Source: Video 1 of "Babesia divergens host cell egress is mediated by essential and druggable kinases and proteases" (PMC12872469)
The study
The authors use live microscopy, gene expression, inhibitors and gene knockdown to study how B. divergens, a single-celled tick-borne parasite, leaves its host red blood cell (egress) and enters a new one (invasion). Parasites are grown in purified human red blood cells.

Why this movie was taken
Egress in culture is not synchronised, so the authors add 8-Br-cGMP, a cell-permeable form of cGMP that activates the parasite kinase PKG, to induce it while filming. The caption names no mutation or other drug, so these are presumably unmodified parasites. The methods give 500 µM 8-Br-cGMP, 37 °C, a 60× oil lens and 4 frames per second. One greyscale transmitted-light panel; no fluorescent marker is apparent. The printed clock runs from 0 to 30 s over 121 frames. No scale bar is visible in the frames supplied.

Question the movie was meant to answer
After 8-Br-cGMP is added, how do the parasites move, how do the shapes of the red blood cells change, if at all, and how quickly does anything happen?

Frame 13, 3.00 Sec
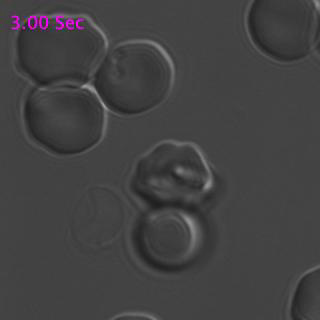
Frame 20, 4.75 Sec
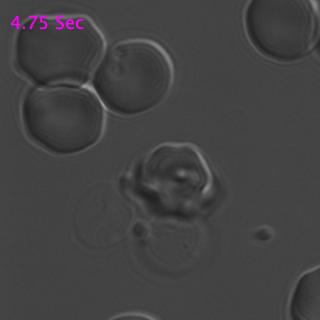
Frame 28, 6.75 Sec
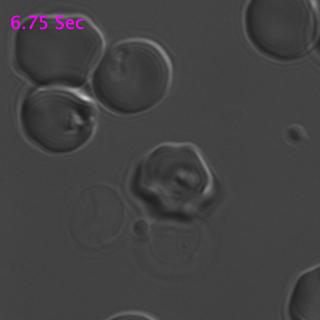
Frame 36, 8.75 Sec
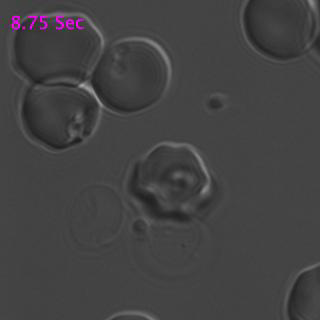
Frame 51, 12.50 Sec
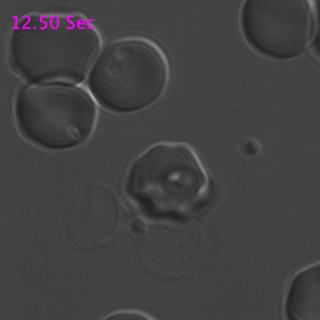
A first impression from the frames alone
Contact to apparent internalisation takes under 5 s, with the closing step about a second. Seen: contact at 5.75 s, deep puckering from 6.5 s, a pinched trough still present at 9.25 s, a small rounded body just inside the margin by 10-10.25 s, and a closed margin by 10.5 s. A pale rounded body is distinct inside the outline from 25 s. The notes cite a 34 s average for internalisation in earlier films, so this is unusually quick. Inference: 8-Br-cGMP may leave merozoites already primed for secretion and motility, or this parasite may be an outlier.

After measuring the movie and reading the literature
Red-cell entry time, already measured by authors
One Babesia parasite seems to vanish into a red blood cell in under 5 seconds, but that is only when the cell stops buckling; the authors show this same event in their Figure 1c, mark entry as complete 7.5 seconds after contact, and report an ordinary average of about 11 seconds.

A Babesia merozoite entering a red cell first grips it and wrenches its membrane about, then slips in while the cell relaxes. The first reader timed the first part and called it the whole. Two limits come first: no marker in this film shows when the membrane seals, and 0 of 6 movies show an untreated wild-type invasion, so neither sealing nor a drug effect on speed can be tested here.

The description of the pixels is good, for one event. The merozoite touches the lower cell of the trio at 5.75 s. The cell buckles from 6.25 s, most strongly from 6.5 to 9.25 s; a body with a pinched rim remains at 9.5-10 s, and the margin is smooth at 10.5 s. Texture at the entry site rises from about 27 to 38-49 and is back at 27 by 10.5 s. No frames are duplicated. So 4.75 s from contact to a smooth margin is real.

A smooth margin is not entry. The body lies within the outline by 6.00 s, before strong buckling. In the two knockdown movies that show contact with a new cell, the margin smoothed without entry in 2 of 2 parasites: the ASP2 parasite sat within a closed outline from about 17 s and left at about 39 s, and the ASP3 parasite deformed its cell repeatedly. In the present movie the body fades by eye after 10.5 s, though my patch measure stays flat then and does not confirm it. Focus shifts affect its reappearance near 25 s.

The source paper settles the matter. Fig. 1c is this same event, rotated, with its clock set back 2.25 s; 18 of 18 panels match by eye. The authors' arrows put contact at 5.75, start of internalisation at 9.75 and completion at 13.25 s on the movie clock: 7.5 s in all. Their averages are 6 +/- 2.7 s (n=14), 4.5 +/- 1.1 s (n=10) and 10.8 +/- 3.0 s overall (n=10). This parasite is about one standard deviation quick. The 2023 preprint gives the same phase times.

The 34 s comparison is mismatched: it begins at tight attachment and includes deformation, in dyed cells imaged every 0.75-1.3 s. A roughly threefold gap remains. Extended Data Fig. 1H shows 8-Br-cGMP leaving merozoite invasion yield about unchanged, against priming, although yield is not speed. I give drug-accelerated entry about 6-7%. Nothing here is new beyond the source paper.

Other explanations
1) 8-Br-cGMP primes merozoites and speeds entry. The needed test, untreated against treated single-cell timing, cannot be run: 0 of 6 movies show an untreated wild-type invasion. FOR: the 2018 films give 34.3 +/- 12.85 s internalisation and 72.2 s in all (fastest 38 s), with no inducer mentioned in the passages read. AGAINST: that 34 s runs from tight attachment and includes the deformation, so its counterpart is roughly 10 s, not 1 or 5 s; dyed cells, confocal imaging and 0.75-1.3 s sampling; and Extended Data Fig. 1H (n=3) shows merozoites pre-incubated with 8-Br-cGMP invading at about the untreated level across the range, though that is an endpoint yield, not a speed. The residual roughly threefold gap is unexplained. 0.07. 
2) This parasite is an outlier. AGAINST: 7.5 s against 10.8 +/- 3.0 s, n=10. 0.03. 
3) The body stayed on the outer surface. FOR: in the ASP2 knockdown (1 parasite) deformation ends by about 17 s with a round body within a closed outline, which leaves at about 39 s; in the ASP3 knockdown (1 parasite) the outline smooths more than once without entry. AGAINST here: it stays at one site, is still there at 30 s, and the authors mark it complete. 0.04. 
4) Timing artefact. AGAINST: regular clock, no duplicates, same intervals in Fig. 1c. Under 0.01.

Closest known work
Nearest: PMC12872469 (source; opened): same event, same drug, same timing; it places completion later than the reader. Nothing is left as new. PMC10002801 (2023 preprint; passages read): same phase times, 6 +/- 2.7 s and 4.5 +/- 1.1 s, and same Fig. 1C arrow scheme. PMC6148197 (Sci Rep 2018; passages read): same species and sequence, slower (34.3 s from tight attachment to full entry; 72.2 s from release), different definitions, dyes and frame rate. PMC3117698 (Vet Res 2011; passages read): B. divergens released by electroporation into bovine cells; invasion within seconds, 70% of competent parasites in under 45 s, a bulk assay that cannot time one entry. PMC3323635 (B. bovis 2012; passages read): gliding, invasion and vacuole loss within ten minutes; no entry time in the passages read.

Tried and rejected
Duplicated frames and drift: neither explains it. Half-cell texture was dominated by the rim; a patch with a mirrored control times the deformation but failed to register the fading of the body seen by eye, so it cannot time completion. A second wild-type invasion was sought in all five other movies: none. An untreated comparison timed the same way was sought in two further searches: none.

